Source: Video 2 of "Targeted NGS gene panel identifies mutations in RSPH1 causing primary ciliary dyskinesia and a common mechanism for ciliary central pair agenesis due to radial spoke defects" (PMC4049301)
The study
The authors sequence a panel of candidate genes in people with primary ciliary dyskinesia, an inherited disease of motile cilia, and examine the structure, proteins and beating of airway cilia from patients carrying mutations in RSPH1, which encodes a protein of the radial spoke head inside the cilium.

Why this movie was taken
It is part of the description of ciliary beating in the patients. It shows living ciliated respiratory epithelial cells from a nasal biopsy (brush or rhinoprobe, inferior turbinate) of patient 166 II:1, who carries two different RSPH1 mutations (a splice-site change, c.275-2A>C, and a nonsense change, p.Trp94*). The cilia are viewed from the top; a companion movie shows the same patient's cilia from the side. The method is high-speed video light microscopy at 37°C, with no stain or fluorescent marker, so grey levels are only optical contrast. There is one panel, a grey rectangle inside a black border. Frame rate, playback speed and scale are not given.

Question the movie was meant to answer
How do this patient's cilia move when viewed from above, and what path does their beat follow?

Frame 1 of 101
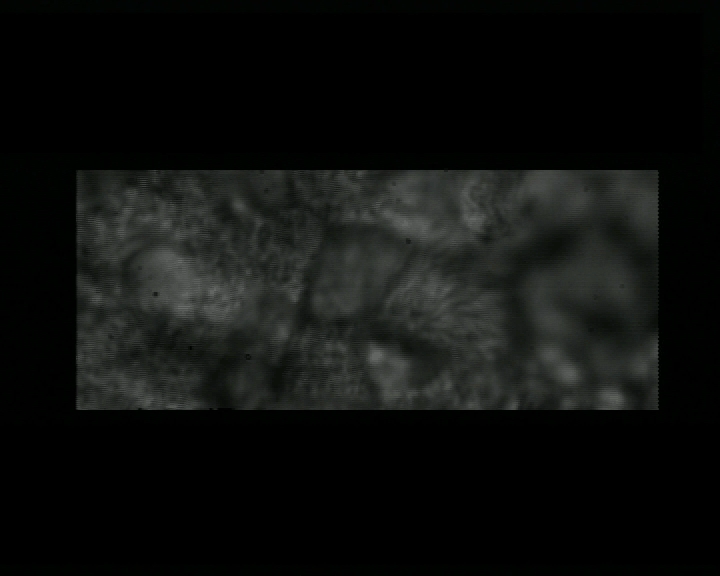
This is a living sheet of nasal epithelium seen from its airway surface, where multiciliated cells each carry a couple of hundred motile cilia among mucus-secreting and other cells. In a healthy motile cilium, dynein arms slide nine outer doublet microtubules against one another, while radial spokes reach inward to the central pair. Spoke heads, which include RSPH1, are thought to relay central-pair signals that restrict which dyneins act when, keeping the stroke nearly planar so that neighbouring cilia push mucus one way. This patient has a splice-site and a nonsense allele, so functional RSPH1 is probably scarce or absent. The top view tests whether the tips still sweep back and forth along a line. In other spoke-head defects and in cilia lacking a central pair, they may instead trace circles.

The epithelium still bears cilia: fine speckle over several cell surfaces fits shafts and tips seen nearly end-on, and one cell right of centre carries a tuft of fanned, hair-like shafts seen obliquely. The smooth, rounded areas between them, including the one in the close-up, are probably non-ciliated or secretory cells, or surfaces out of focus. So ciliary assembly has not failed outright, but one frame cannot show whether, or along what path, these cilia beat.

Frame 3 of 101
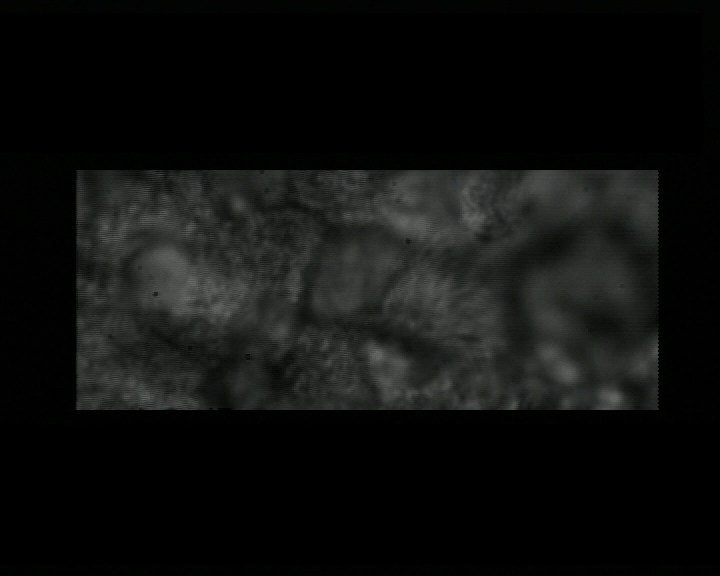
The cilia appear to be beating, so the dyneins in these axonemes can still drive microtubule sliding without a normal supply of RSPH1. Over these frames the speckle over the ciliated cells rearranges from one frame to the next, and the individual shafts in the oblique tuft lose their sharp outlines. Meanwhile the smooth, rounded cells and the borders between cells stay in place. A drifting or refocusing sheet would have altered these too, so the motion most likely belongs to the cilia themselves.

This fits the spoke head's proposed role as a regulator: losing it should disturb which dyneins fire and when, rather than remove the motor force. The bright patches around the rounded cell in the close-up shift and reshape, but no tip can be followed reliably from frame to frame. Planar sweeping and circling therefore both remain possible, and without a frame rate, beat frequency cannot be judged.

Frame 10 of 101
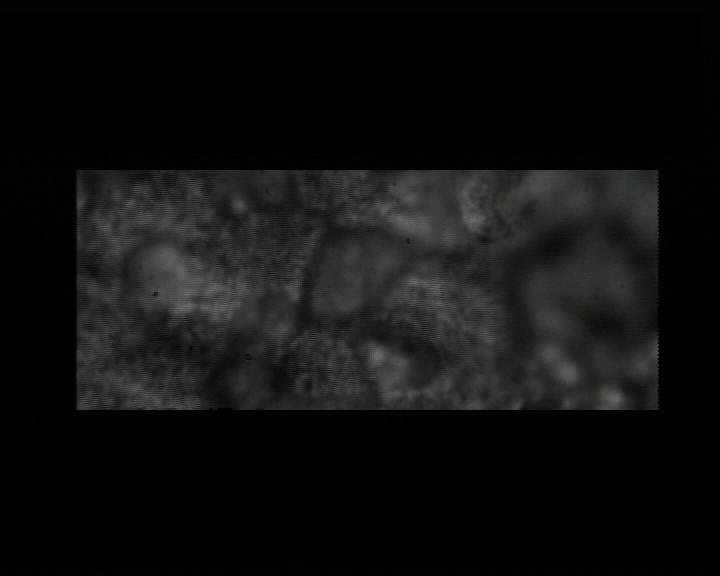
The cilia on a single cell keep changing their lean together, so the axonemes still bend through sizeable angles and some coordination within the cell probably survives. In the oblique tuft, the fanned shafts of the earlier frame break up into compact speckle, as expected when shafts tilt toward the viewer. By now streaks lie along the tuft's upper edge in a different direction from the original fan. A simple sweep along one line should return the shafts to the same axis, so this change of direction hints at movement out of a single plane. Different cilia coming into focus could look the same, and no tip traces a complete loop.

In a ciliated patch next to the rounded cell, the speckle looks unlike itself from one frame to the next but resembles itself again every three frames, while the rounded cell's own rim hardly changes. That favours cyclic beating over random jostling. The tuft has not repeated a pose in this time, so its beat is probably several times slower, although three frames per beat is close to the limit of the sampling. Whether these strokes would propel mucus in one direction remains unknown.

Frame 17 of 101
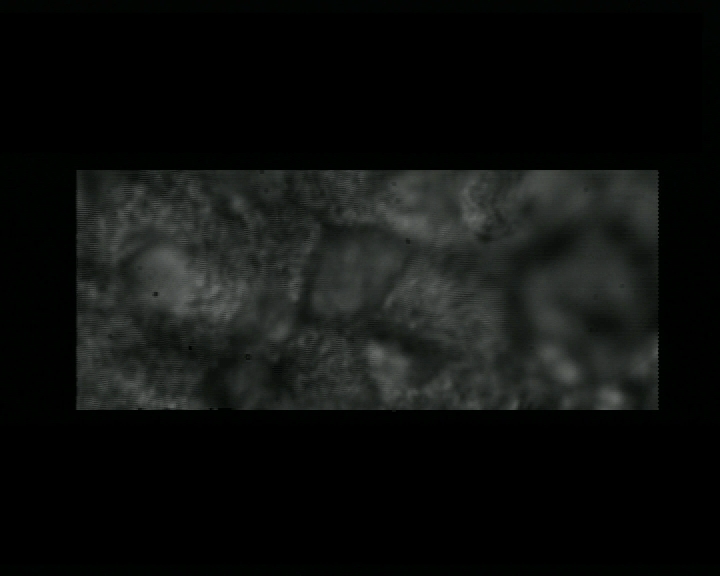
The cilia in the oblique tuft swing their axis round step by step, which strengthens the case for a stroke that leaves a single plane. Shafts along the tuft's upper edge first lie almost across the cell, then spread into a long fan, then stand steeply against the border with the smooth polygonal cell, which stays fixed. A planar sweep seen squarely from above would move shafts to and fro along one line. A tilted view of a planar stroke could still mimic part of this turn, and no single tip can be followed round a circle.

The steep fan matches the opening of the movie, 15 frames earlier, so the tuft has now completed its first full cycle. The ciliated patch next to the rounded cell has meanwhile kept repeating about every three frames. Neighbouring multiciliated cells here therefore appear to beat at very different rates, not merely out of phase. Dynein-driven bending thus continues rhythmically, while its direction may be poorly constrained without normal spoke heads, as the circular beating of other patients with spoke-head mutations suggests (PMC7147805).

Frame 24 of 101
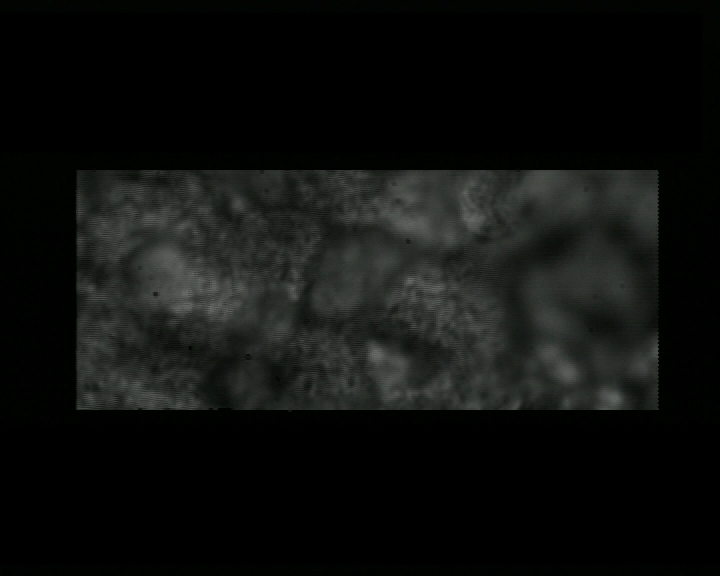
The cilia of the oblique tuft have come round to a pose seen before, which makes their movement look like a repeating cycle. The shafts start as a fan beside the polygonal cell, turn into compact speckle as they point more toward the viewer, and end with streaks beginning to lie across the tuft's upper edge, much as 15 frames earlier. The fan, speckle and crosswise streaks come in the same order as before. A simple to-and-fro sweep should retrace its poses in reverse, so this order favours a looping path, as expected if dynein activation is poorly confined to one plane without normal spoke heads.

Each displayed frame interleaves two successive moments, which roughens fast-moving cilia. The crosswise streaks are still there when the two moments are separated, and they slope slightly, so they are real shafts. As the speckle gives way to streaks, the grains shift quickly away from the polygonal cell, having moved much less while the shafts were steep. No single tip traces a loop, and the rounded cell's rim shows only slight flicker.

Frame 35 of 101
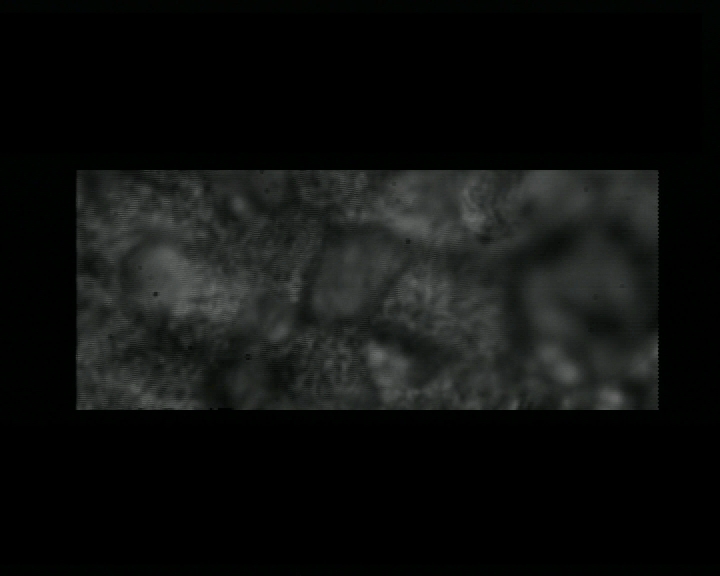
The cilia of the oblique tuft run through the same succession of poses again, which strengthens the case for a repeating loop. Their crosswise streaks lengthen into curved shafts arching over the cell and then move broadside, at right angles to their own length, rather than along it. The shafts beside the polygonal cell then stand steeply against its border and finally shorten into speckle, presumably as they tilt toward the viewer. The steep pose returns 15 frames after its last appearance, the same interval as the earlier recurrences.

When the shafts near the polygonal cell steepen, those on the far side still arch, so cilia on this one cell probably differ in phase or direction. Poor restriction of dynein activity without normal spoke heads could explain such an out-of-plane stroke, although oblique viewing remains an alternative and no single tip traces a circle. As the near-side shafts turn from steep to end-on they almost stop, which looks like the turning point of the stroke. The rounded cell's rim changes only slightly and without a clear rhythm, whereas bright ciliated patches beside it look most alike three frames apart.

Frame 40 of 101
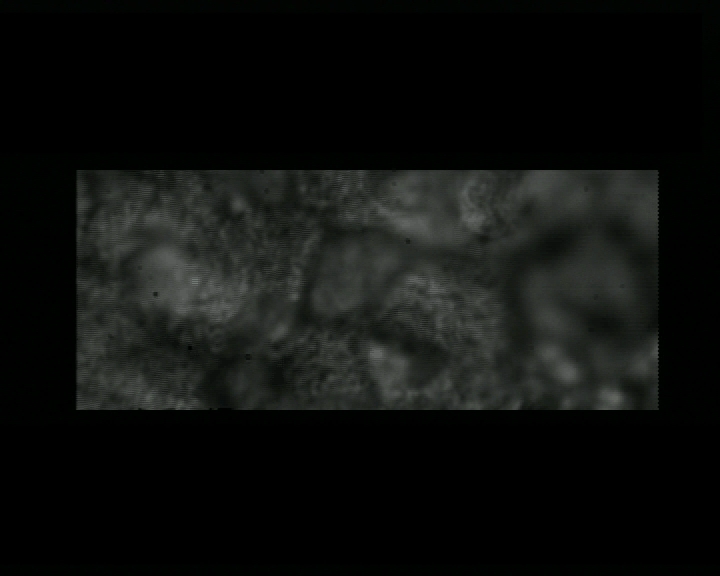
The cilia of the oblique tuft sweep through the fastest part of their cycle, keeping the same order and the same period. The shafts nearest the polygonal cell are already compact, end-on speckle, while those on the far side spread into a fan pointing away from that cell. The end-on grains then move quickly away from the polygonal cell, two to four times as far per frame as in the slow part of the cycle, and begin to draw out into shafts lying across the tuft's upper edge. This pose returns 15 frames after its last appearance. Such regularity suggests that the axoneme's bending oscillator, in which sliding and bending are thought to switch dyneins on and off in turn, still works with little functional RSPH1.

The repeated order, without a visible reversal, continues to favour a looping path. Dynein activity may pass around the ring of doublets, as proposed for rotating cilia without a central pair. The quick sweep while the shafts point upward would also suit an effective stroke, so a planar stroke viewed obliquely is not excluded, and no single tip traces a circle.

The rounded cell's rim gives no dependable beat period.

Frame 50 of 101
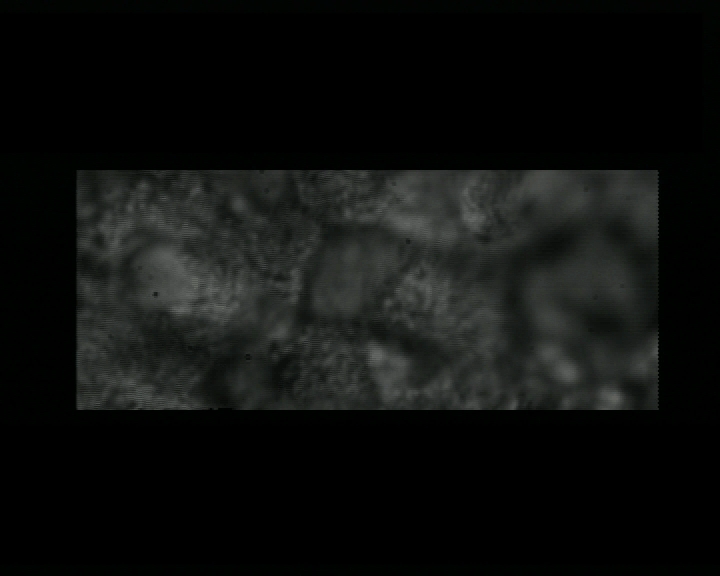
The cilia of the oblique tuft pass through the remainder of their cycle, again without backtracking. Their shafts lengthen into arches lying across the cell, then turn gradually until they stand steeply along the border with the polygonal cell, and finally shorten into compact speckle, presumably as they tilt toward the viewer. Speckle returns 15 frames after its last appearance, so a different phase now supports the same period. The axis also turns in the same sense as in earlier cycles. A stable sense of turning fits dyneins being switched on in a consistent order around the axoneme, rather than erratic bending.

In other patients with spoke-head defects, some axonemes lack the central pair, which could help explain a rotating stroke here, but this movie cannot show that structure. The tilted view still leaves the loop's true shape unknown. Beside the rounded cell, ciliated patches again look most alike three frames apart, so these cilia keep a much faster beat than the tuft, too coarsely sampled for its path to be read.

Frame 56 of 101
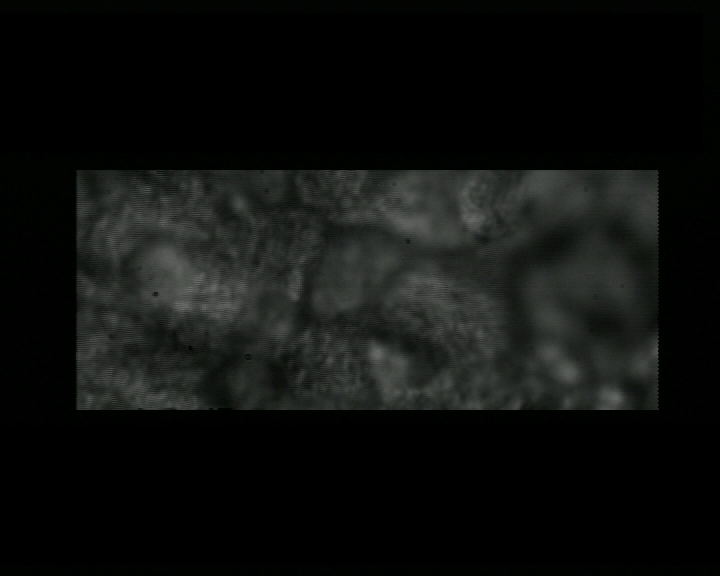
The cilia of the oblique tuft complete another turn, moving from a pose pointing toward the viewer into a sideways lean. Compact speckle lasts about four frames while shafts on the far side slant away from the polygonal cell. The end-on grains barely move at first, then sweep rapidly away from the polygonal cell and soften into long arches lying across the cell. This crosswise pose comes 15 frames after the last one, so the dynein-driven oscillator keeps its period and order. The slow start looks like a turning point between strokes, and the rapid sweep suggests that some fast-slow asymmetry survives.

The ciliated cell across the polygonal cell repeats its pattern roughly every three frames, about five times as often as the tuft, so the two differ in beat rate and hold no fixed phase. Such mismatch would weaken mucus transport. Looping alone need not abolish flow: embryonic nodal cilia, normally without a central pair, drive directed flow by rotating about a tilted axis (PMC2814853). No flow is visible here, and no single tip traces a loop.

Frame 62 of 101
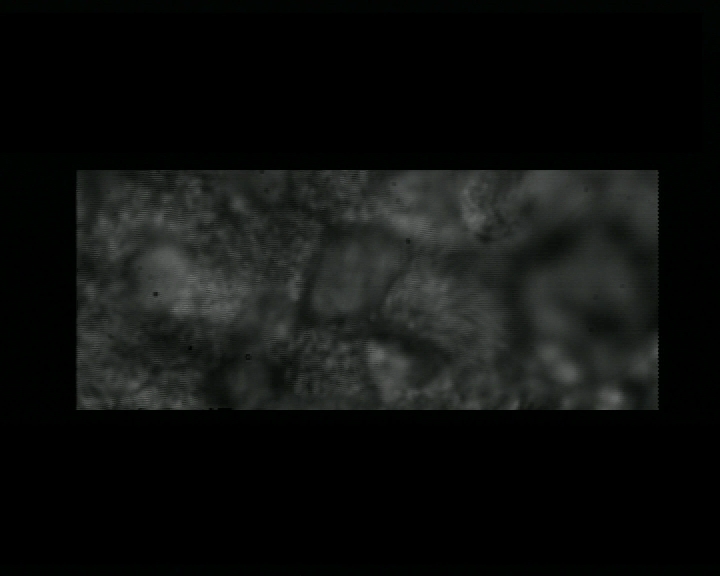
The cilia of the oblique tuft swing from lying across their cell toward standing along the polygonal cell, continuing in the same sense as in earlier cycles. Long curved shafts persist for about five frames while those nearest the polygonal cell steepen first. By the end the shafts look shorter and more speckled, and that cell's border emerges as a thin dark line, probably because the cilia overlying it have moved away or tilted toward the viewer.

This is the slow part of the beat. The shafts travel mostly broadside and cover much less distance per frame than during the end-on sweep that preceded it. Healthy airway cilia also pair a fast effective stroke with a slower recovery stroke (PMC6197291), so this leg may be a recovery-like return that swings out to the side. A steadily swept tilted cone would not by itself explain so large a difference in speed, though end-on tips and lying shafts are not tracked equally well. The shafts clearly curve, so the dyneins are still bending them rather than pivoting rigid rods, but no single tip traces a loop. Beside the rounded cell, ciliated patches still repeat about every three frames.

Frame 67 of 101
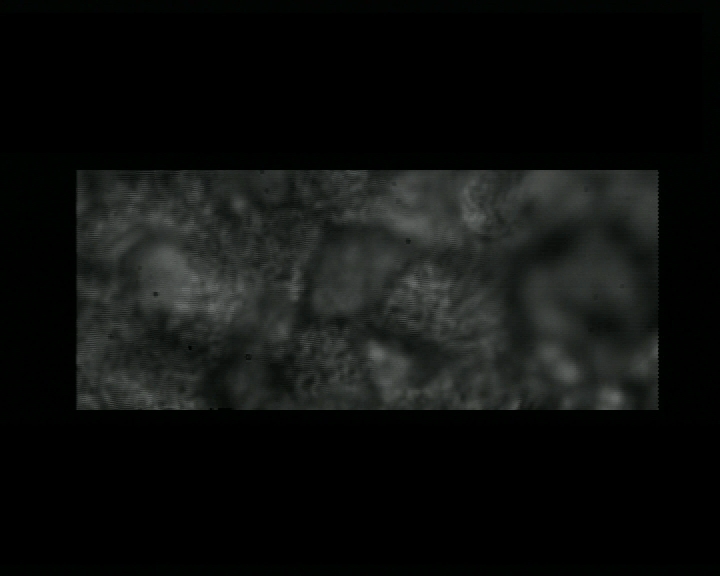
The cilia of the oblique tuft reach the end-on part of their cycle again, on schedule 15 frames after the last such phase, so the axonemal oscillator is still keeping time. Steep shafts along the polygonal cell shorten into compact speckle within about two frames. The grains move very little as they form, then start to sweep away from the polygonal cell by the end, so the cilia seem to slow at a turning point before a faster stroke.

Far-side shafts stay long, lying low across the cell and then slanting away from the polygonal cell. This could be a phase lag across one cell, or a domed surface that shows its edge cilia from the side.

The cycles so far show one clear end-on phase each. That suits shafts sweeping a tilted cone, which would point toward the viewer once per turn. A planar beat with a low, bent recovery stroke could also look end-on only once, so this is supportive, not decisive. The rounded cell's rim changes only within flicker.

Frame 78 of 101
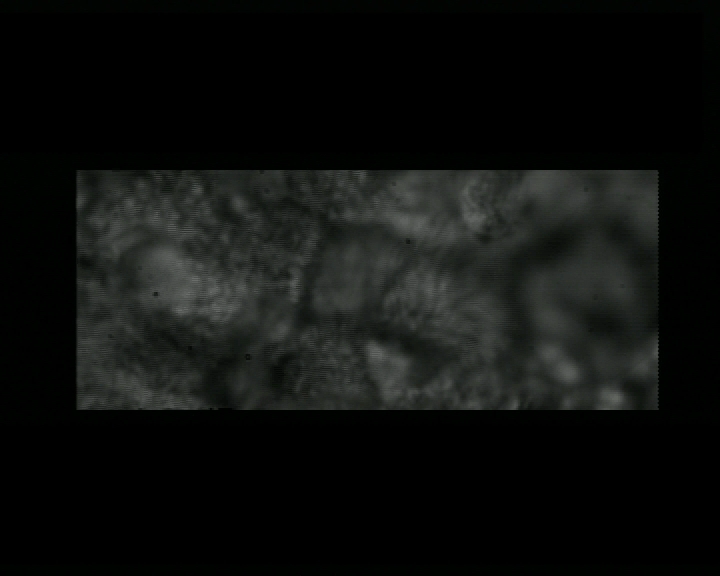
The cilia of the oblique tuft make most of another turn in the same order. Compact speckle sweeps quickly away from the polygonal cell and gives way to long arches across the cell within about two frames. The arches hold for three or four frames, drifting slowly broadside, then the shafts nearest the polygonal cell steepen and begin to shorten. The arches and the steep pose each return 15 frames after their last appearance, so the dynein-driven oscillator remains steady.

At full arch, near- and far-side shafts form one continuous set of curves, so cilia across this cell probably bend together, perhaps coupled through the surrounding fluid. Their phase is graded rather than equal: the far side reaches its end-on-like speckle about three frames after the near side, a fifth of a cycle. That could be a small wave crossing one cell, though a domed surface would also make the two sides look different. The cycle is uneven, with a brief fast leg away from the polygonal cell and a longer slow return. An obliquely viewed planar stroke remains possible, and no tip traces a loop. Around the rounded cell, the rim changes only within flicker.

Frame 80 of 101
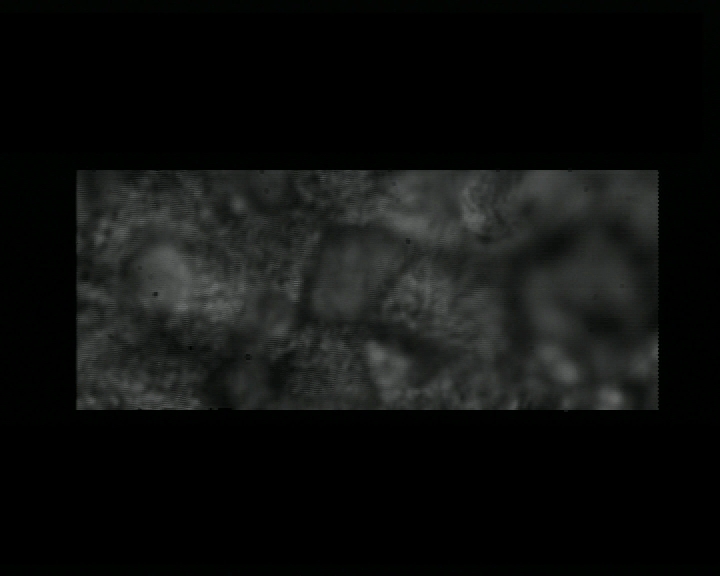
The cilia of the oblique tuft return to the end-on part of their cycle, about 15 frames after the last, so the dynein-driven oscillator still keeps time with little functional RSPH1. Their shafts shorten into compact, curled speckle, while the neighbouring polygonal cell stays fixed and its border with the tuft sharpens into a dark line. The shafts have probably tilted toward the viewer and uncovered that margin, as at the same phase one cycle earlier. This entry again follows the steep pose without backtracking, which supports a loop but does not exclude an obliquely viewed planar stroke.

Around the rounded cell, the outline becomes steadily clearer over these three frames as the bright patches beside it rearrange, probably because neighbouring cilia swing off its edge. This coincides with the tuft's end-on phase, but the rim has shown no dependable period, so the two groups cannot be called synchronised. No single tip traces a circle.

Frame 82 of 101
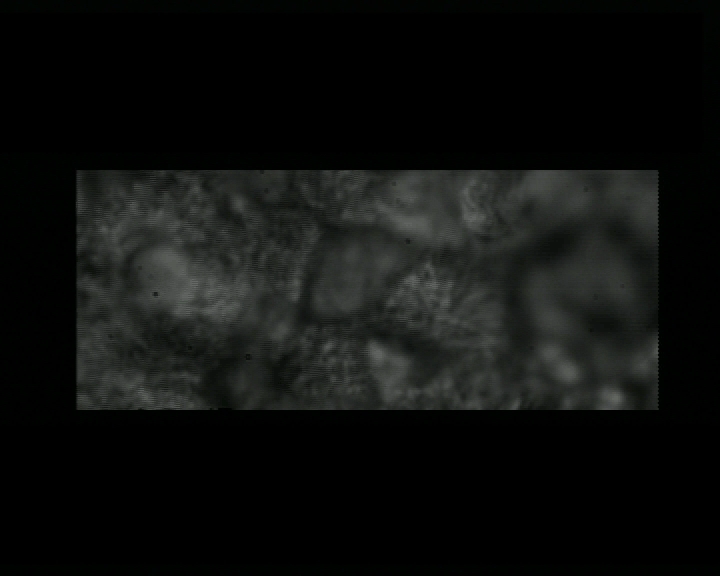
The cilia of the oblique tuft pass their turning point and begin a quick stroke, so their dyneins are again bending the shafts in the usual order. The end-on grains beside the polygonal cell, nearly still when they first formed, become crisper and start to shift away from that cell, while fine shafts on the far side emerge and slant the same way. The same change from slow to fast came at this phase in earlier cycles, so the order still holds. Shafts seen end-on nearer the polygonal cell and splayed at the far edge fit a domed surface or a small phase lag across one cell. Two frame steps show the start of this sweep but do not by themselves separate a tilted loop from an obliquely viewed planar stroke.

Around the rounded cell, the shaded crescent on one side persists while bright patches beyond it fade and those at the opposite margin blur together. Neighbouring cilia are probably changing their lean there, but no stroke path can be read.

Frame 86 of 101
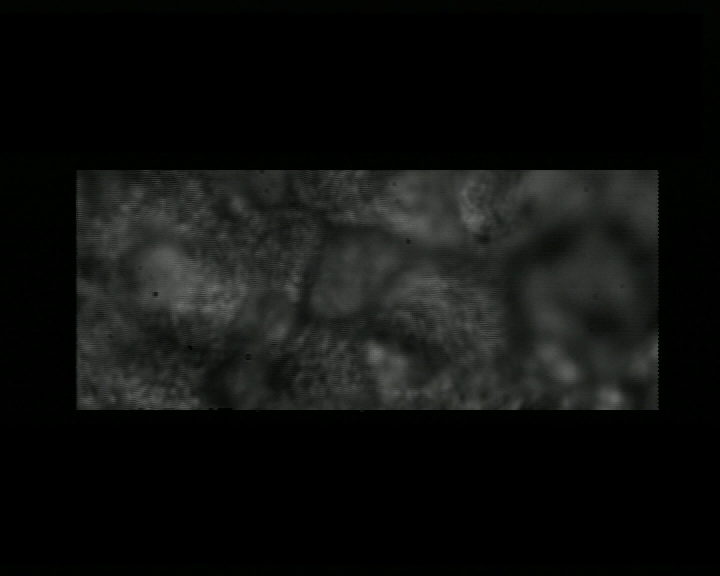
The cilia of the oblique tuft make the fast leg of their beat, leaving the end-on part of their cycle and leaning sideways as their dyneins bend the shafts through the next phase. Compact speckle lasts one more frame, softens in the next, and by the end has become long concentric arches across the cell. These blur the margin with the fixed polygonal cell, probably because shafts now lie low near it. Arches return 15 frames after their last appearance, so the oscillator remains steady.

The grains sweep away from the polygonal cell two to four times as far per frame as the shafts move on the slower return, as in each earlier cycle. A cone swept past the line of sight would change its projected direction quickly even at constant speed, but it would not by itself make the tips travel so much farther. A surviving fast-slow asymmetry is therefore likely, within a loop or in an obliquely viewed effective stroke. No tip traces a loop.

The rounded cell's rim merely sharpens and softens within flicker.

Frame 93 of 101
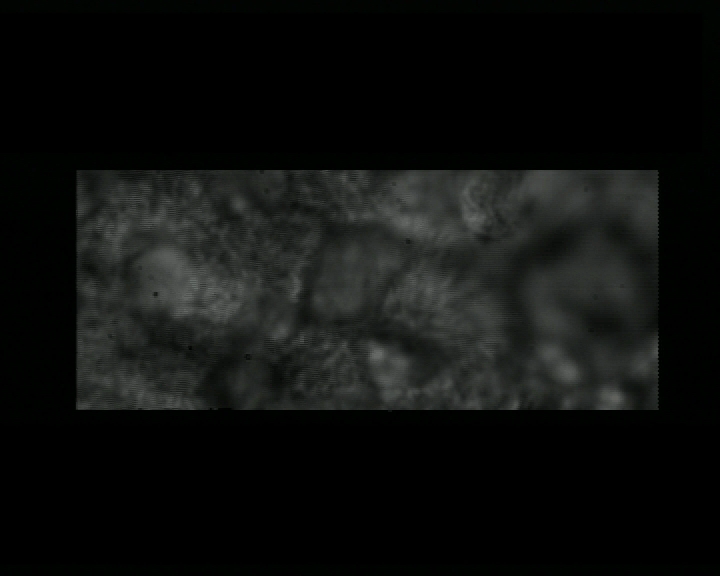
The cilia of the oblique tuft make the slower part of their turn, from lying across their cell to standing along the polygonal cell, so dynein activity is still being switched in the usual order with little functional RSPH1. Long arches hold for about four frames. The shafts nearest the polygonal cell then steepen while far-side ones still arch, and by the end they are shortening as that cell's fixed border darkens again. The steep pose returns 15 frames after its last appearance.

This passage takes roughly twice as long as the preceding change from end-on to crosswise, and the shafts cover less distance per frame, as in earlier cycles. The cilia therefore probably retain some fast-slow asymmetry. The return is also not a reversal of the fast leg: the shafts move broadside first and only then back toward the polygonal cell, as expected of a loop. No tip traces a loop, so an obliquely viewed planar stroke remains possible.

The rounded cell's rim darkens once early on and then softens, within its usual flicker.

